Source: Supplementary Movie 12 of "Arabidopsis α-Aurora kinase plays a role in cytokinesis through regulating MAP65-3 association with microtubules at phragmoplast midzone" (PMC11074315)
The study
The authors use Arabidopsis thaliana mutants, MAP65-3 variants and live imaging to ask whether α-Aurora acts on MAP65-3 in the phragmoplast, the microtubule array that builds the new cell plate between daughter cells.

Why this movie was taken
It is a FRAP (fluorescence recovery after photobleaching) test of MAP65-3AA-GFP, in which serines 528 and 570 are changed to alanine so they cannot be phosphorylated, expressed from its own promoter in the map65-3 mutant during cytokinesis. The supplementary list gives this variant; one sentence of the main text attaches this movie number to the phospho-mimetic DD variant instead, so the identity is not fully certain. Single panel, greyscale: white is the GFP fusion; microtubules and membranes are not labelled. A chosen region was bleached with a 488 nm laser. The printed clock (min:s) runs from -00:10 to 05:10, one frame every 10 s. No scale bar is printed in the frames shown.

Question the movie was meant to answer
After part of the GFP signal is bleached, does fluorescence return there, how much and how fast?

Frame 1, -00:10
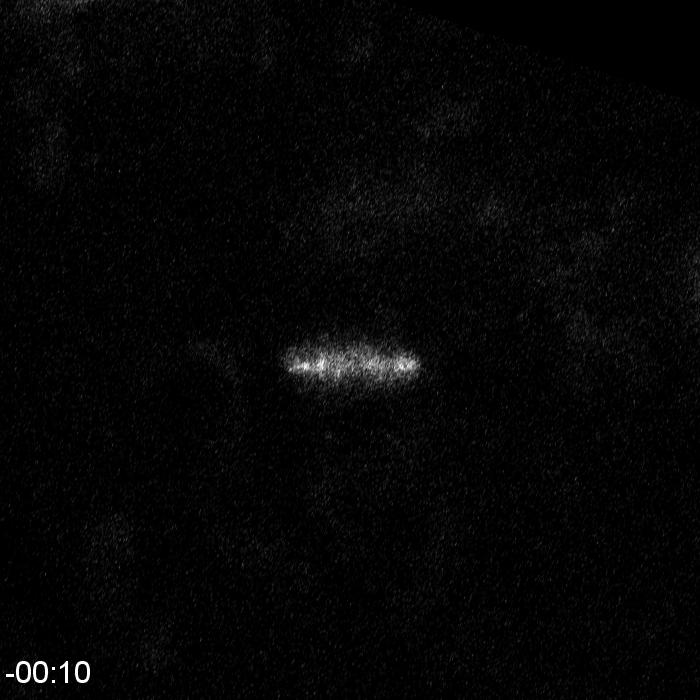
A plant cell is in cytokinesis, dividing by building a new wall from the inside out. Its phragmoplast consists of two opposed sets of microtubules whose plus ends meet at a midzone, where vesicles delivered along them fuse into the cell plate. MAP65 proteins preferentially cross-link antiparallel microtubules (PMC9643714), and MAP65-3 does so where the two sets overlap, holding the halves together. As the plate grows outward, microtubules are lost behind the advancing edge and new ones form at it, so the cross-linker must both grip and let go. Phosphorylation by α-Aurora is thought to loosen that grip; this variant, probably the non-phosphorylatable AA form, asks what happens to turnover without it.

Before bleaching, MAP65-3-GFP is concentrated in one band across the division plane, densest in a thin midline, as expected for antiparallel overlaps. A weaker haze on both sides suggests some protein along the flanking microtubules, although out-of-focus light could contribute. The signal is patchy but nearly as strong in the centre as toward the edges, so the phragmoplast is probably still a disc that has not cleared centrally. The surrounding cytoplasm is very dim, so most detectable protein is bound. Recovery after bleaching will require bound, bleached molecules to leave and fluorescent ones to replace them.

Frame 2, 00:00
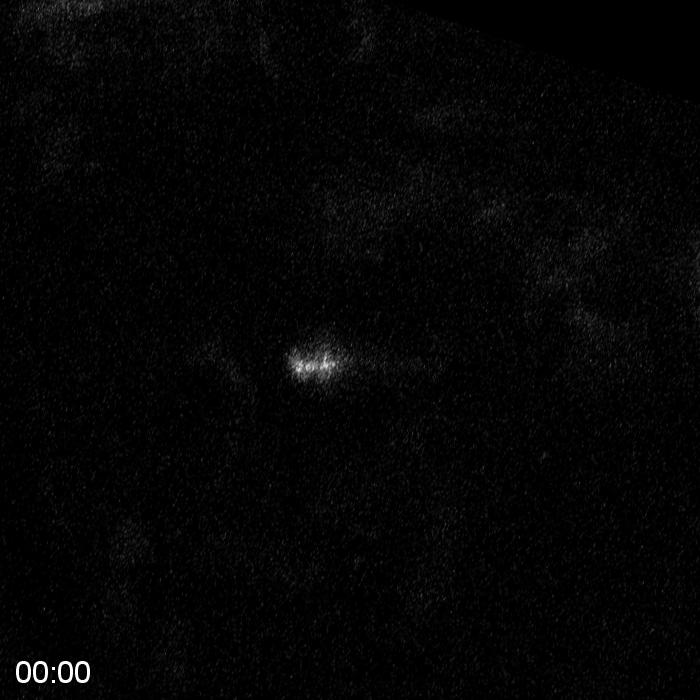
The phragmoplast has not been dismantled: the laser has destroyed more than nine-tenths of the GFP fluorescence on MAP65-3 across about three-fifths of its width, including one outer edge. The now-dark protein is presumably still bound there, with the microtubules beneath it intact, although neither can be seen. The spared part keeps its bright midline and flanking haze, so it can serve as an internal reference, although it too has lost about 13% of its signal, through stray bleaching light or early exchange with dark protein.

A faint trace remains along the division plane in the bleached part and already fades toward the outer edge. It could be incompletely bleached protein, light spreading from the spared part, or the first fluorescent molecules to bind; this single frame cannot separate them. The weak signal just past the former edge was about as bright before the bleach, so it is no sign of outward growth and is more likely cytoplasm at the cell's side.

The bright-to-dark transition is still fairly steep, so MAP65-3 has not mixed freely along the midzone by this first post-bleach image. Because the bleach removed much of the cell's visible fluorescent pool, even fully exchangeable protein might not restore the original brightness.

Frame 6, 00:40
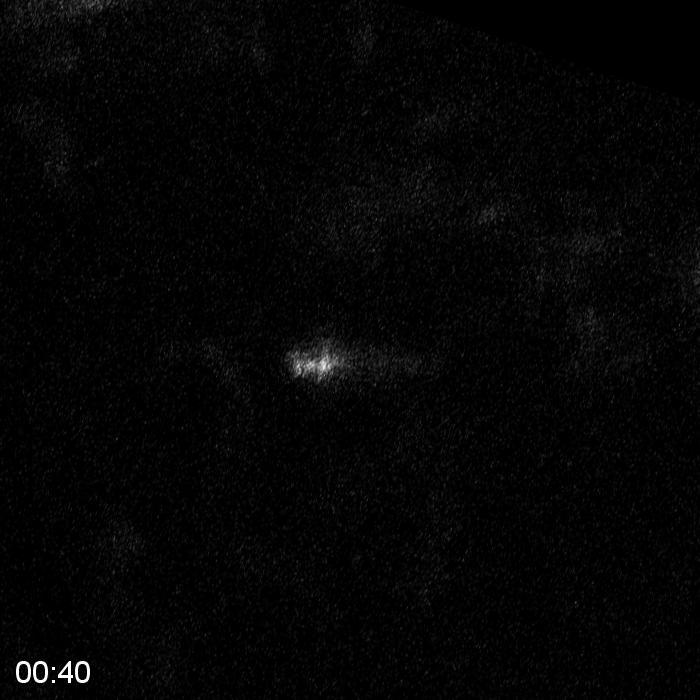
MAP65-3-GFP is slowly returning to the bleached part of the phragmoplast, so at least some of the cross-linker is exchanging. The trace there has about doubled over 40 s, yet only some 8% of the lost signal is back and it remains far dimmer than the spared part. Its increase argues that fluorescent molecules are arriving, although some of the original trace may still be incompletely bleached protein.

The signal has risen by similar amounts next to the spared part, in the middle and near the outer edge, with no bright front advancing. That favours molecules binding from the cytoplasm over protein sliding along the midzone, though fast diffusion with rebinding could look similar. Across the division plane the returning band is spread much as it was before the bleach, only dimmer. New protein therefore probably binds the overlaps and flanking microtubules in roughly the original proportions, within the noise of so weak a signal.

The spared midzone stays bright and the boundary remains clear, so much of its MAP65-3 is held for longer than 40 s. The far edge has not clearly moved outward.

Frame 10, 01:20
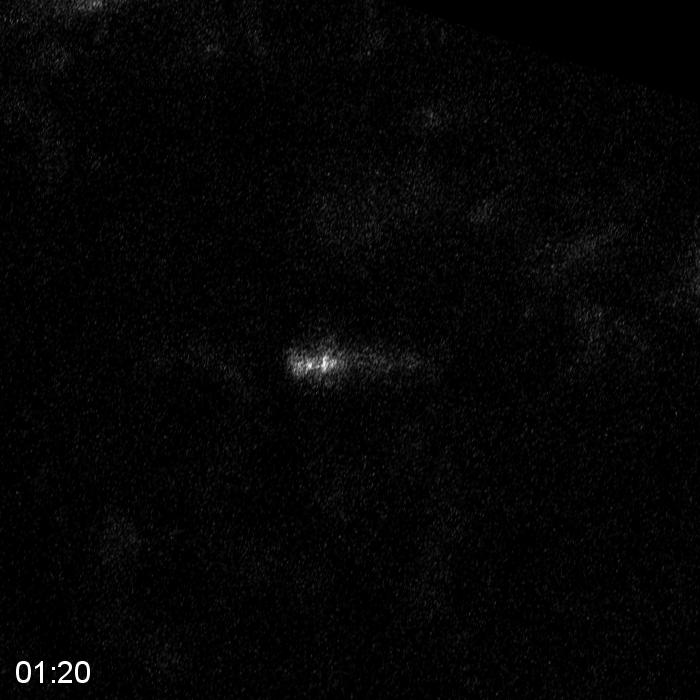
MAP65-3-GFP keeps exchanging into the bleached part of the phragmoplast, and the band there brightens by about a third over these 40 s while remaining far dimmer than the spared midzone. The rise is steady enough to stand clear of the frame-to-frame flicker. About 14% of the lost signal is back by 80 s, so probably only a minority of the cross-linker has been replaced, with the rest still bound and dark, although loss of fluorescent protein to the bleach also limits how bright this region can become.

The returning protein lies along the whole bleached length. It is brighter nearer the spared part, but so was the trace left by the laser, and gains since the bleach are similar along the length, so this gradient alone does not show local release and rebinding. The bright boundary has not advanced, so large-scale sliding along the midzone remains unlikely. New signal is strongest along the division plane and is spread across it much as before the bleach, consistent with refilling of the original sites. The outer edges have not measurably moved, so expansion contributes little to this recovery.

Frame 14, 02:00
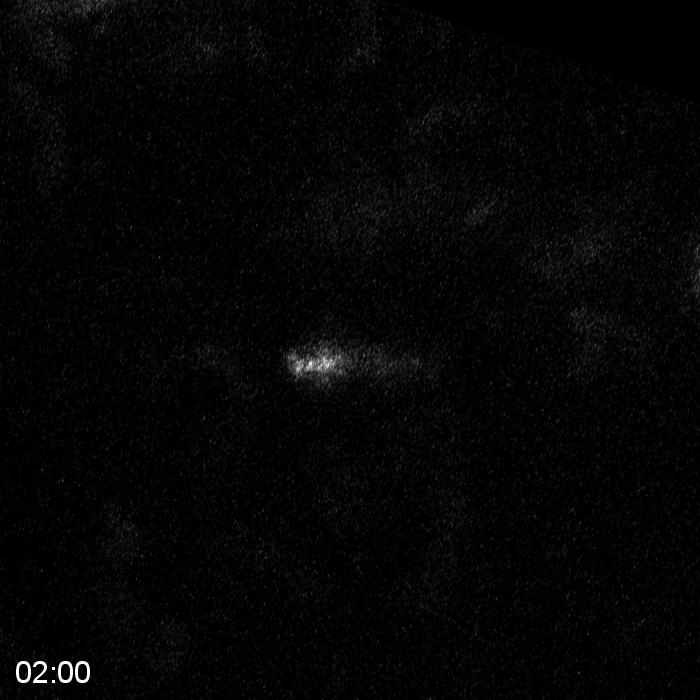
MAP65-3-GFP shows little further net exchange over these 40 s: the bleached part of the phragmoplast stays weakly fluorescent, and any gain is within the frame-to-frame flicker. Either a small, faster-exchanging fraction has largely been replaced, or replacement continues too slowly to resolve here. A shortage of unbleached protein in the cytoplasm could also hold recovery down.

The spared midzone helps to separate these possibilities. If all the cross-linker exchanged quickly through a shared pool, the spared part would dim as the bleached part filled, and the two would converge. Instead, the spared part has held its brightness since the bleach and the strong contrast persists at two minutes, so much of the protein is probably still held on the microtubules. The steady reference also means that imaging itself has bleached little so far. The brightest patch in the spared midzone, on its inner side, has stayed in place since the bleach, giving no evidence of sliding.

Slow release fits the tighter grip expected of the AA form, but this movie alone cannot attribute it to missing phosphorylation. Neither outer edge has clearly advanced.

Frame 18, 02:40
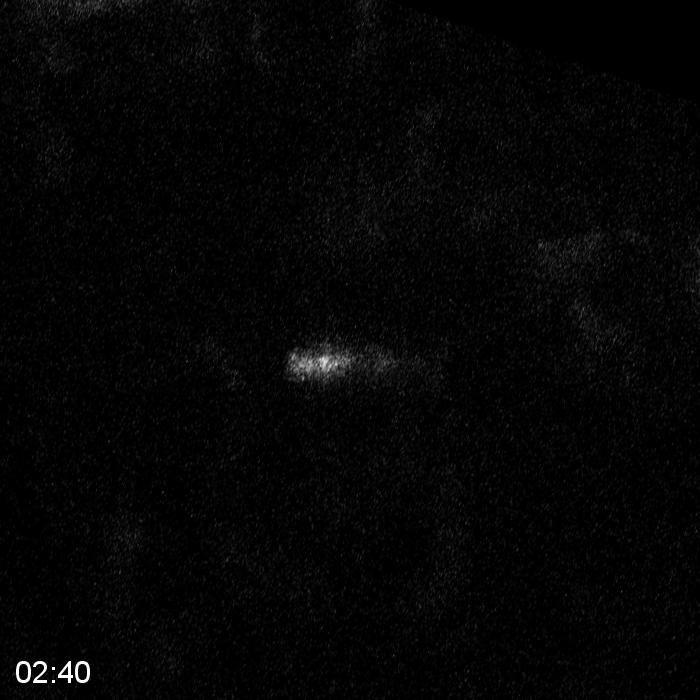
MAP65-3-GFP is still creeping back into the bleached part of the phragmoplast, but the gain over these 40 s, about one hundredth of the pre-bleach signal, barely exceeds the flicker. At 160 s most of the cross-linker there has probably either not been replaced or been replaced by molecules that are also dark. The band stays far dimmer than the spared midzone.

The returned signal fades toward the outer edge, as it has since the laser struck, so the fade is not by itself a sign of hand-over from the bright midzone. Its strongest point is now a patch near the middle of the bleached part rather than beside the spared part, perhaps a denser group of overlaps that binds more of the arriving protein. The bright boundary looks a little softer but has not moved by more than the flicker, so local release and rebinding there is only a possibility.

The spared midline keeps its sharpness and brightness, which gives no sign of MAP65-3 loosening from the overlaps. Neither outer edge has measurably advanced.

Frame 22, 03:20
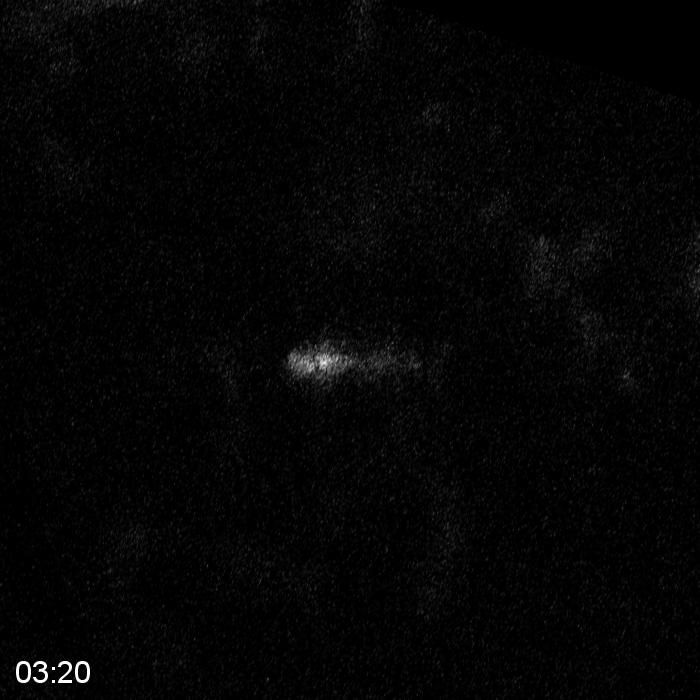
MAP65-3-GFP continues to exchange very slowly: the bleached part of the phragmoplast gains slightly over these 40 s and reaches about 17% recovery of its lost signal at 200 s, still much dimmer than the spared midzone. A large share of the cross-linker therefore probably stays bound for minutes, although the limited supply of fluorescent protein still caps recovery.

The returned protein begins to look narrower across the division plane, with its midline gaining while the flanks do not. If this lasts, replacement molecules are settling at the antiparallel overlaps rather than along the flanking microtubules, but the signal is weak. It still fades toward the outer edge in every frame. That fade has not steepened since the first minute, so it gives no support to a growing hand-over from the bright midzone.

The spared midline stays about as sharp and bright as before, so its MAP65-3 remains held at the overlaps. The bright boundary and outer edges have not clearly moved.

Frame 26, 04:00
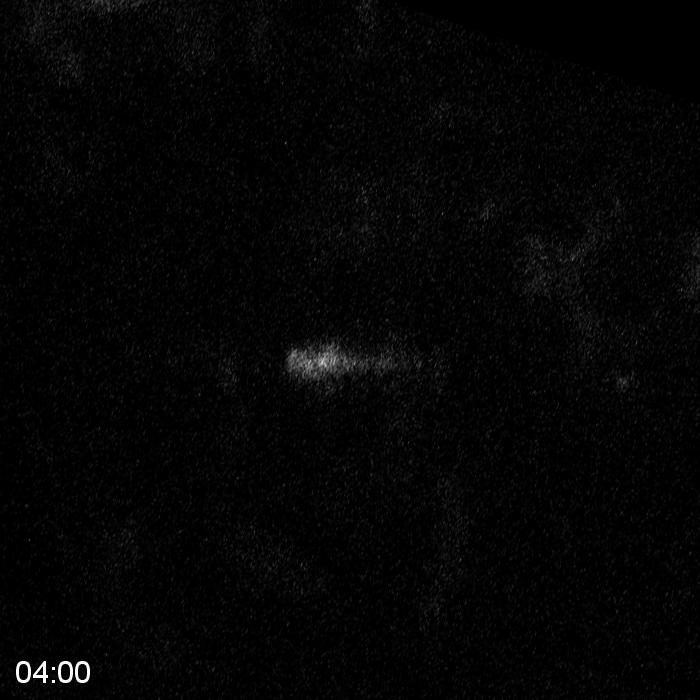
The main change is now in the spared midzone: MAP65-3-GFP along its midline has dropped by about 14% since 03:20, beginning abruptly at 03:30 and lasting, and the midline is less sharp against its flanks. Some cross-linker may be leaving these overlaps, but a slight focus change or tilt of the phragmoplast would look the same; the haze beside its brightest patch has also thinned toward one daughter cell and strengthened toward the other, as a tilt might produce.

The bleached part shows no gain and may dip slightly. Its returned protein now lies in a thin band along the division plane, narrower than before the bleach, and this has lasted through the interval. Replacement molecules therefore seem to favour the antiparallel overlaps, which suggests that the overlaps survived the bleach and still have sites to bind.

The band fades outward, as it has since the bleach, and its brightest patch remains near the middle of the bleached part. The contrast with the spared part is still strong after four minutes and points to a large, slowly exchanging bound pool. Neither outer edge has clearly advanced.

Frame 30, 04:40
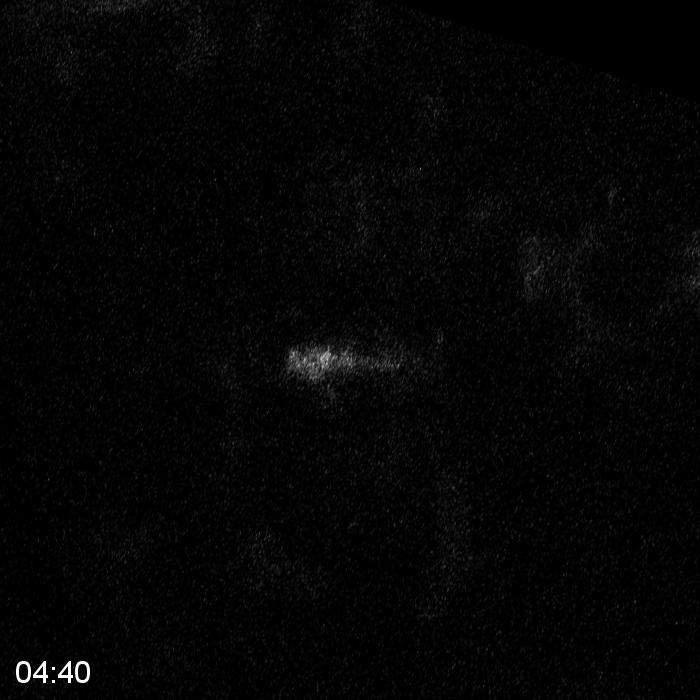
The spared midzone goes on losing MAP65-3-GFP, its midline falling by a further 16% or so, while the bleached part neither gains nor loses. The fluorescence that leaves the spared part is thus not appearing in the bleached one. Exchange with dark protein, net release from the overlaps, or a tilt out of focus could each explain the loss; steady imaging bleach fits poorly, because the spared part held its brightness for the first three minutes.

From about 04:20 a faint strand also extends from one face of the spared midzone into one daughter cell, clearest at 04:40. It may be MAP65-3 on a bundle of flanking microtubules, or part of the phragmoplast tilting into view; without a microtubule marker this is a guess.

The returned protein keeps to a narrow line along the division plane, consistent with binding at antiparallel overlaps. The patch near the middle of the bleached band persists, with little movement, and gives no support to long-range sliding. Most of the cross-linker there probably remains bound and dark nearly five minutes after the bleach, within the limit set by the reduced fluorescent pool. Neither outer edge has clearly advanced.

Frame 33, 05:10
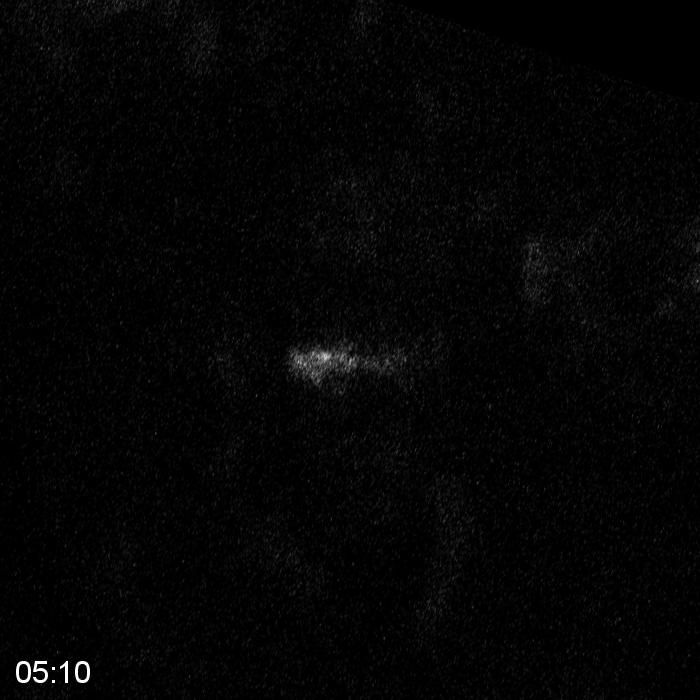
MAP65-3-GFP ends the movie only partly exchanged: five minutes after the bleach the bleached part of the phragmoplast has regained about 15% of its lost signal and is still clearly dimmer than the spared midzone, with almost no gain over these last 30 s. Most visible recovery came in roughly the first 80 s, followed by slow creep and a plateau. This suggests a smaller exchanging fraction and a larger one held on microtubules for minutes, although the depleted fluorescent pool also limits the rise.

The spared midzone keeps dimming, and that alone narrows the contrast between the two parts now. The strand on one of its faces is still visible. The returned protein still follows the division plane in a band narrower than before the bleach, so a preference for antiparallel overlaps remains likely. Neither outer edge has measurably advanced, so new growth did not refill the region.

In the paper's companion movies, unmodified MAP65-3 and the DD form regain a third to a half of their lost signal within two minutes, while MAP65-3 in aur1 aur2 returns about as slowly as here. Slow release therefore fits a cross-linker that α-Aurora cannot loosen, and so the AA form better than the DD form. One cell per condition cannot settle the variant's identity or show that phosphorylation sets the rate.

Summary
A plant cell in cytokinesis builds its cell plate with a phragmoplast, whose two opposed microtubule sets are cross-linked by MAP65-3 where they overlap. Before bleaching (-00:10), MAP65-3-GFP was concentrated along the division plane, nearly as strong in the centre as at the edges, with a weaker haze over the flanking microtubules. By 00:00 the laser had darkened about three-fifths of the phragmoplast, including one outer edge; the rest kept its form but dimmed by about 13%.

Fluorescent cross-linker then returned along the whole bleached length, mainly in the first 80 s, followed by slow creep to about 03:20 and a plateau. The returned protein kept to the division plane and became narrower across it after about 03:10. At 05:10 the bleached part was still clearly dimmer than the spared part. Some MAP65-3 therefore exchanges within a minute or two, while a larger share probably stays bound for minutes, holding the two halves together. The spared midzone held its brightness for three minutes, then lost about a quarter of its signal by the end. The bright boundary did not sweep across the gap, and the phragmoplast did not clear centrally or expand unmistakably.

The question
Fluorescence returns, but slowly and only in part: about 8% of the lost signal by 00:40, 14% by 01:20, 17% by 03:20 and 15% at 05:10. Relative to the spared part the last value is about 27%, but that includes the late dimming of the spared part itself. No half-time can be given, because the bleach removed much of the fluorescent pool and the final plateau is uncertain. Similar gains along the bleached length, without an advancing front, favour binding from the cytoplasm.

The companion movies give a comparison. At two minutes, unmodified MAP65-3 had regained about a third of its lost signal and the DD form about half, while MAP65-3 in aur1 aur2 had regained about 15%, close to the 14% here. Slow turnover therefore fits the AA form better than DD, as the supplementary list says. One cell per condition cannot prove the identity or show that phosphorylation sets the rate.

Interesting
First, a bright MAP65-3 patch on the inner side of the spared midzone stays in nearly the same place from 00:00 to the last half-minute, and the brightest patch lies close by before bleaching. It may mark a dense, long-lived group of overlaps. A weaker patch near the middle of the bleached part also lasts for minutes. Confidence is moderate to high for the first; imaging it with labelled microtubules, and bleaching it alone, would test this.

Second, from 03:30 the spared midline dims and softens, and from about 04:20 a faint strand extends from one of its faces into a daughter cell, without any matching gain in the bleached part. MAP65-3 might be leaving the overlaps and decorating flanking microtubules, or the phragmoplast may be tilting out of focus. Confidence that the change is real is high, but confidence in its cause is low; a microtubule marker and image stacks would test it.

Third, the bleached band fades outward, but it did so from the first post-bleach image, so the fade is not good evidence of hand-over from the spared midzone. Only a narrow strip at the boundary regains a larger share of its loss than the rest, which would allow short-range release and rebinding. Confidence is low; photoactivating a small spot would show whether protein spreads. The faint signal just past the bleached edge was as bright before the bleach as just after it and is probably cytoplasm at the cell's side rather than new overlaps.

